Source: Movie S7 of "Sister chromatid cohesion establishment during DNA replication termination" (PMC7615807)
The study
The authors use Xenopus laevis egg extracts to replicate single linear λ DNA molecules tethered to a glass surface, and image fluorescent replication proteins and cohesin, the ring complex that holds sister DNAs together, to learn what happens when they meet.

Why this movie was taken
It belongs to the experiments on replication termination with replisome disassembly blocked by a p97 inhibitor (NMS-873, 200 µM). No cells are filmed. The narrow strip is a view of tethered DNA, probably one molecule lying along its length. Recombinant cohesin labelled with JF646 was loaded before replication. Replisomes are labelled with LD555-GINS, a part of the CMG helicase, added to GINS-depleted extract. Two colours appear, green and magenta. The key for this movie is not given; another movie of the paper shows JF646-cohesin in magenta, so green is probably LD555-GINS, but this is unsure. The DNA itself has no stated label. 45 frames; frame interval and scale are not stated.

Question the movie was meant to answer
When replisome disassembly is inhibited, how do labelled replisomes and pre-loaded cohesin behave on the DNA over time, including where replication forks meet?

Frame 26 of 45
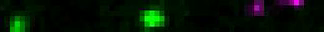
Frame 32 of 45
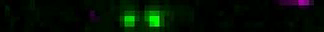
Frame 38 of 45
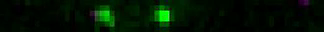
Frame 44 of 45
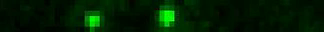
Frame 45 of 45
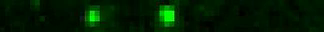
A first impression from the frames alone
Merged replisomes split and one travels away, while a cohesin spot on the same side does not share the motion. Seen: the merged GINS focus broadens leftward, resolves into two by frame 32, and the left focus crosses the gap to a faint cohesin spot. That spot lies in nearly the same place in frames 28-32 and again in frame 38. Inference: if DNA recoil or slack carried the GINS focus left, cohesin farther left on the same DNA should shift too. Its near-fixed position therefore favours CMG translocating on copied duplex after passing its partner. Established: converging CMGs encircle opposite strands, can pass each other, and are not extracted when p97 is blocked. Limits: the cohesin spot is not seen in frames 33-37, so its identity is not certain, and sister DNAs could move separately.

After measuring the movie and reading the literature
Helicases part after meeting, already shown by authors
On one DNA molecule where removal of the copying machines is blocked, two that met separate again and one glides away, as the authors report; a cohesin mark that stays still for about five frames argues against drift of the whole molecule, but not against retraction of a loose copied strand.

First, what could not be tested: this is one molecule, with one GINS colour, no DNA stain and no other opened movie with p97 blocked. Which helicase went left, and whether the still cohesin lies on the same duplex, are unknown.

When two replication forks meet, CMG helicases normally leave DNA through p97. Here p97 is blocked. Two GINS foci merge by about frame 20, stay as one until frame 29, and part again. The left one moves from 137 to 93 px over frames 30-45, about 6 kb; the right one stays at 150-155 px to frame 37, then shifts slightly right.

The first reader's extra point is that a cohesin spot farther left does not share the motion. The movie shows it near 92-96 px in frames 30-32, and Fig. 4A, with stronger contrast, to about frame 34, while GINS moves from 137 to 119 px (by eye). So the observation holds, for about five frames. Corrections: the spot drifted about 20 px right earlier; a farther-left spot moved about 11 px left as the split began, which counts against a fully still DNA; and the moving GINS carries its own cohesin, probably the spot seen at frame 38.

Passage and onward movement is the authors' own reading: 67% of 27 events are scored as bypass with cohesin sliding, and this molecule is Fig. 4A. The early speed, 0.43-0.47 kb/min, resembles the paper's mean of 0.426. But the match depends on the window: the incoming fork averaged 0.25-0.27 kb/min over frames 7-18 and 0.41-0.45 only in frames 14-18. Without inhibitor, converging GINS vanish (Movie S4, one event). A review describes passage and continued movement as known.

The still cohesin argues against drift and whole-arm recoil, not against movement of one sister. A sister is freed when a fork reaches a DNA end, and the right outward fork was lost near where I estimate the right end to be. In two no-inhibitor kymographs (fig. S9D, E) cohesin glides 7-9 kb in about 14 min after GINS has gone, which the authors attribute to sister collapse. The left focus here slows in a similar way and stops close to the cohesin left where the left GINS was lost. I give translocation about 55% and freed-sister retraction about 30%.

Verdict: observation confirmed in 1 of 1 molecule; interpretation partly supported; main finding already in the source paper (Fig. 4, fig. S15). What is left is a modest caution about this one event.

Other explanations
1) Retraction of a freed sister DNA carrying GINS and cohesin, about 30%. For: GINS experiments use biotin-λ-biotin DNA; the paper says a sister is freed when a replisome reaches a DNA end and attributes cohesin movement after termination in 2 kymographs (fig. S9D, E) to it. In S9D cohesin glides about 7 kb in about 14 min and stops, and in S9E about 9 kb in a similar time, after GINS has gone (by eye). The right outward fork was lost after frame 9 at x=224, perhaps a few kb from the right end (end position estimated). A static cohesin on the still-tethered sister or at the left fork does not exclude this. Against: speed resembles a replisome; sister collapse can take only one to a few frames; the fitted asymptote (82 px) is not exactly the remnant position (92-96 px).
2) Elastic recoil of the left arm, about 7%. Against: middle cohesin still in frames 30-34. For: the farther-left spot moves about 11 px left.
3) Replisomes bounce, each returning to its own side, about 6%. Focus brightness is too similar and partly saturated to assign identity. Before merging, more cohesin was usually at the left converging focus (131 against 65 in frame 18, but 21 against 71 in frame 19), so cohesin does not settle it either.
4) Stage drift, about 2%. It cannot move two foci in opposite directions, though common rightward drift is seen in frames 20-30.

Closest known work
PMC7615807 (source, opened; nearest): same molecule and same bypass reading. What is left over: only the unannotated static cohesin as an internal position mark in 1 molecule, which does not decide the mechanism.
PMC11048390 (review, opened): says Dewar 2015 showed converging helicases pass and Low 2020 single-molecule imaging showed terminated CMGs keep translocating without DNA synthesis; no cohesin mark mentioned in the passages read. The two primary papers were not found in the index and not opened.
PMC8335557 (review, opened): fork DNA suppresses CMG ubiquitylation until termination; background.
PMC10104875 (listed in checks, not opened): CMG motion with yeast proteins.

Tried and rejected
Compression bleed as the source of left-focus magenta: rejected using the right focus as control and Fig. 4A's separate channel. Repeated frames: no zero frame difference. Brightness as replisome identity: not usable. Pre-merge cohesin content as identity: inconsistent between frames 18 and 19. Stage drift as cause of the split: rejected, foci move in opposite directions. Frame-38 spot as reappearance of the fixed cohesin: not secure. Searches for Low 2020 returned only related papers.

